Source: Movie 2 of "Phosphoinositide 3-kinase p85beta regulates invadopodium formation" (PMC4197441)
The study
The authors ask what p85β, a regulatory subunit of phosphoinositide 3-kinase, does in cell adhesion and invasion, by changing its level in fibroblasts and in BLM cells, a human metastatic melanoma line.

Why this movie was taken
It is one of a pair (control and p85β siRNA) made to follow cell adhesions live. BLM cells on a glass-bottomed dish were transfected with siRNA, then 24 h later with GFP-paxillin, and imaged after a further 24 h. Paxillin marks cell adhesions; its signal is shown in grey on black. Imaging is by TIRF microscopy (depth 70 nm, 100× objective), so only the layer next to the glass is seen. Single panel, 39 frames. The methods give one image every 2 min for at least 90 min; no clock or scale bar is visible in the frames shown.

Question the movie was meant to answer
How do the number, size, position and lifetime of paxillin-marked adhesions behave over time in this condition?

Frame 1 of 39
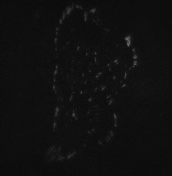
A BLM melanoma cell grips the glass through integrins, which scaffold proteins such as talin, vinculin, FAK and paxillin couple to actin. In migrating cells generally, small adhesions form beneath the advancing edge, and some enlarge and elongate as actomyosin pulls on them, then dissolve so the cell can move on. GFP-paxillin in the TIRF layer therefore reports where this machinery is assembled against the glass. Class IA PI3K, which p85β helps regulate, makes PIP3 and feeds into Rac/Cdc42 and actin assembly; the experiment asks whether adhesion number, size and lifetime depend on p85β. This is probably the p85β-depleted cell, but it could be the control, so I would not assign its features to knockdown.

At the start the cell is spread and attached around much of its margin, which paxillin traces as a broken, elongated outline. The largest patches sit at the ends and at one projecting corner, probably where tension is concentrated, while one tapered end carries a fan of parallel streaks. Beneath the cell body lie many small dots and short streaks, several sharing an oblique orientation, suggesting pull along common actin bundles. Whether these are young, persisting or dissolving adhesions, a single frame cannot say.

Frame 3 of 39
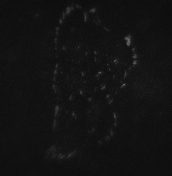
Over these two intervals, about 4 min at the stated rate, the cell keeps its grip on the glass while individual adhesions beneath it gain or lose paxillin. The marginal patches, including the large corner cluster, hardly move, so they last at least this long and the cell is not visibly advancing there. Under the body, a short oblique streak near the indented edge brightens steadily and another nearer the centre sharpens, while several neighbours fade, among them the forked adhesion toward the fan. A dot also becomes distinct near the long side.

Because close neighbours change in opposite directions, bleaching or a uniform focus shift cannot be the whole cause; local paxillin binding and release, probably tuned by tension and FAK/Src signalling, fits better, although small lifts of the membrane could also dim a site. At the tapered end, the fan's outermost streaks weaken as those further in become clearer, perhaps early remodelling or slight retraction.

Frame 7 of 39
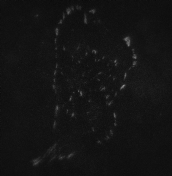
The cell is extending its tapered end and anchoring it to new glass. Within one interval, a faint paxillin patch appears beyond the fan; it brightens over the next two and then holds its place, while streaks behind it lengthen along the same axis. This corrects my suggestion of slight retraction there. Probably actin polymerization pushed the membrane out, new integrin adhesions captured it, and actomyosin tension then aligned and reinforced them; PI3K-Rac signalling could contribute, but paxillin cannot show that. An existing overhang settling onto the glass would also look sudden in TIRF.

Elsewhere, the cell releases thin adhesions between its far end and the corner cluster, which itself persists. The streak at the indented edge has enlarged, consistent with maturation under load. Under the body, the central streak loses paxillin and breaks up, while another near the long side gains it, so turnover remains local. The far end has not visibly retracted, so this is local extension, not yet whole-cell migration.

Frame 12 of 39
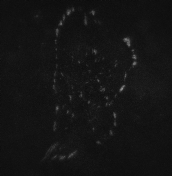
The cell gives up its new foothold and draws the tapered end back. The paxillin patch beyond the fan fades and shifts inward over one interval, and is gone by the next, about 4 min at the stated rate; after that the tip barely moves. The extension I described was therefore short-lived, not a lasting anchor. Probably the young adhesion came apart under actomyosin pull, perhaps helped by FAK/Src-driven disassembly, although membrane lifting off the glass would also remove the signal. The streaks behind it gather into a slender curved bundle, while the innermost adhesion of the fan lengthens and brightens, as if taking over load.

At the indented edge, the adhesion keeps enlarging and creeps slightly inward, consistent with reinforcement under tension. The corner cluster persists. Beneath the body, several small adhesions fade while two dots near the centre gain paxillin, so these sites turn over faster than the large marginal ones. At the far end, one small group dissolves late, without obvious retraction of that edge.

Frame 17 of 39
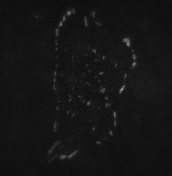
The cell keeps withdrawing its tapered end, then begins a small new probe there. The outer tail of the curved paxillin bundle fades over about three intervals, leaving a shorter, straighter bundle set further in, so the pause at the tip was temporary. Probably actomyosin pulled the weakened outer ends loose while their inner ends held, although membrane lift could contribute. In the last interval, a thin streak reaches outward from the neighbouring small patch, either a new adhesion or an old one lengthening along a bundle; whether it holds is open.

Beneath the body, turnover remains local: a clear central adhesion largely fades, another breaks into a row of dots, and two short streaks nearer the far end gain paxillin over two to three intervals, one elongating as if put under tension. A central adhesion toward the tapered end more than doubles its paxillin over the interval, so some central sites are being reinforced. The margin is not uniform either: the corner cluster and the adhesion at the indented edge persist, but an adhesion on the long side toward the tapered end loses about two-thirds of its paxillin, most abruptly in the first interval. Local conditions, probably the load each site carries, therefore seem to matter as well as whether a site is marginal or central.

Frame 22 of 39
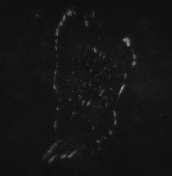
The cell re-extends its tapered end, and this time part of the new grip holds. The thin streak left open earlier thickens and brightens over several intervals, so it has matured rather than collapsed. Beside it, the longer bundle abruptly gains a faint outward tail three intervals in; two intervals later its outermost part has pulled back, but the bundle still reaches further than before. Probably actin-driven protrusion offers new contact sites and actomyosin tension selects those that hold, although membrane settling onto the glass could add to the sudden appearance.

At the indented edge, the persistent adhesion narrows and lengthens toward the tapered end, consistent with growth along a loaded actin bundle. Beneath the body, one oblique adhesion dissolves over about four intervals, while a nearby patch resolves into parallel streaks, then mainly one. At the far end, a small adhesion is lost and its neighbour keeps only its inner part, a hint of local release there while the corner cluster stays fixed.

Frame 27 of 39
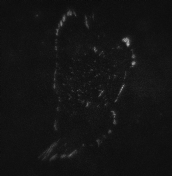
The cell broadens its renewed grip at the tapered end. The long paxillin bundle opens within the first interval or two into several parallel streaks, and by the end its outermost one lies on glass slightly outside the bundle's edge at the start of this interval, though no further out than the brief tail before it. The neighbouring streak that had matured loses a little of its outer tip, so gain and loss run side by side here. Probably new adhesions form along separate actin bundles, although one compact adhesion splitting would look similar.

The corner cluster stays in place but is being reinforced: its paxillin signal rises by about a third, and a few faint new adhesions appear just inward of it, toward the far end. At the indented edge, the adhesion extends further toward the tapered end and gains a distinct terminal spot while its trunk thins, suggesting paxillin redistributing along a loaded bundle. At the far end, the surviving adhesion lengthens inward as its neighbour fades; this weakens my hint of release there and fits reinforcement under tension instead. Beneath the body, one of two paired adhesions fades around mid-interval and a more isolated one toward the tapered end dissolves, while the oblique streak near the indented edge persists.

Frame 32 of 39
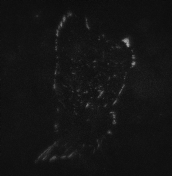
The cell now moves its grip toward the tapered end while loosening it at the far end. The outermost paxillin streak of the tapered fan reaches further onto the glass, mostly in the last two intervals, while the inner adhesion that had lengthened earlier thins. At the indented edge, the terminal spot I described becomes a separate short adhesion from the third interval on, as the link to its trunk breaks. Probably paxillin assembles at the newer site under tension along the same actin bundle, while the older part slowly disassembles.

At the far end, the faint neighbour of the surviving adhesion disappears and that adhesion loses its outer tip; a small marginal streak dims abruptly in the last interval. This revives my hint of release there, although the membrane could be lifting. Beneath the body, the pair nearest the far end dims and is gone within about three intervals, yet the oblique adhesion near the indented edge persists, so central adhesions vary widely in lifetime. The corner cluster holds.

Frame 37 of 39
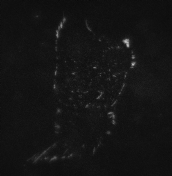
The cell now lets go of part of its far end while extending its grip at the tapered end. The paxillin patch at the far end's tip fades over about three intervals and is gone, leaving the chain of adhesions ending further in. The surviving adhesion beside it loses its outer tip, thins and stretches inward, as if sliding under tension. This strengthens my reading of release there, although membrane lift could contribute. Between it and the corner cluster, the row of small adhesions set further in gains paxillin, so the cell is probably building a replacement margin there. At the tapered end, a faint streak appears beyond the fan over the last two or three intervals, while parallel streaks behind it weaken. Probably actomyosin is pulling weakened rear adhesions loose as actin-driven protrusion offers new sites at the front; the cell body has not clearly moved yet.

On the long side toward the tapered end, two marginal adhesions regain paxillin, one abruptly around the fourth interval, so reinforcement is not confined to the tip. Beneath the body, a new dot gains paxillin and becomes a short streak, while the patch nearer the tapered end fades. The long-lived oblique adhesion thins but persists, as do both adhesions at the indented edge. The corner cluster stays fixed.

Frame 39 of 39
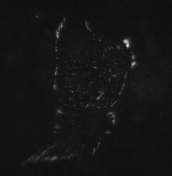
The cell pushes its tapered end further onto the glass while its hold at the far end keeps shifting. The faint streak beyond the fan lengthens and brightens over both intervals, joining the outermost bundle, as the long streak behind it loses paxillin; its tip now lies beyond the short-lived foothold of the opening minutes. Protrusion followed by adhesion growth under tension still fits best. On the long side toward the tapered end, one marginal adhesion nearly doubles its paxillin and elongates, so the cell strengthens its grip there too.

At the far end, the outermost spot of the marginal chain dims in the last interval, but the curved adhesion beside it thickens again, so release there is piecemeal, with load perhaps passing to the sites that remain. Beneath the body, a short adhesion near the long side loses most of its paxillin in about 4 min, while the long-lived oblique adhesion persists.

The corner cluster has held throughout, with about twice its starting signal, and the body has not clearly moved. Marginal adhesions have on the whole outlasted central ones, but the division is not strict: some marginal patches were lost, and a few central sites kept paxillin for the whole movie. From one cell of unconfirmed condition, neither pattern can be attributed to p85β loss.

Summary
The cell is held to the glass by integrin adhesions, which recruit paxillin as they assemble and are probably reinforced or torn loose by actomyosin pull. Times assume 2 min per frame, giving about 76 min; the methods state at least 90 min, so the movie is trimmed or the true interval is a little longer.

The tapered end was the most changeable region. It gripped new glass by 6 min, lost that foothold by 16 min and withdrew further until about 32 min. It re-extended with a lasting grip by 42 min, spread, and by 74–76 min reached past the first foothold. At the far end, adhesions disappeared piecemeal: one nearest the corner at about 40 min, the tip patch between about 58 and 68 min. A surviving adhesion stretched inward and curved, and from about 44 min a row of small new adhesions formed further in. The projecting corner stayed attached and gained paxillin, while the adhesion at the indented edge lengthened and split. Long-side adhesions weakened, then partly recovered late. Beneath the body, small adhesions gained and lost paxillin independently of their neighbours.

The cell therefore redistributed its grip toward the tapered end, without clear movement of its whole body. Protrusion and contraction are inferred, because only paxillin was labelled.

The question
The movie answers it partly, for one cell. Large elongated adhesions line the margin, and smaller dots and streaks lie beneath the body (frame 1). Marginal adhesions last longer on average: of those detectable in frame 1, about half persist to the end, against 3 of 20 or fewer beneath the body. The corner cluster lasts at least 76 min (frames 1–39), whereas the first foothold lasts only about 8–12 min (frames 4–8). Many central adhesions change within 4–10 min, yet the oblique streak lasts at least 34 min (frames 22–39) at a site that holds paxillin from frame 1. Beneath the body, detectable spots rise from about 20 to 30 early, when the whole signal also brightens, then change little; the brighter ones stay near 11–15, dipping to 6–9 at about 48–56 min.

The paired movie, probably the control, shows one cell with fewer, brighter adhesions, about 1.5 times larger in pixel area. That direction would fit smaller adhesions after p85β depletion. With one cell each, unconfirmed conditions and scale, and clipped signal in the paired movie that inflates apparent size, it does not demonstrate an effect.

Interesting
1. The corner cluster roughly doubles in brightness, mostly between about 30 and 56 min, then levels off (frames 17, 21, 29, 39). Nearby far-margin adhesions vanish during this rise, so load may shift to the corner and recruit paxillin; but the far-end tip patch fades mainly afterwards, so its loss cannot explain the gain. The local gain is fairly certain, since bleaching would do the opposite and other adhesions dim meanwhile; the cause is a guess, and closer membrane contact is possible. Traction-force microscopy or a vinculin tension sensor, with a membrane TIRF marker, would test it.

2. The surviving far-end adhesion stretches inward and curves (frames 1, 22, 32, 39). It may slide under contraction, losing paxillin outside and gaining it inside. The shape change is clear, the mechanism moderately likely. Photoactivatable paxillin could separate sliding from treadmilling; blebbistatin would test myosin dependence.

3. The indented-edge adhesion lengthens along the margin, then splits into two, both becoming thin (frames 7, 22, 32, 39). The older part fades as the newer part grows. Contractile actin along this concave edge could guide assembly. Confidence is moderate for splitting, low for cause, because a new adhesion could form nearby. Two-colour imaging of actin and paxillin, then laser cutting of the bundle, would test it.

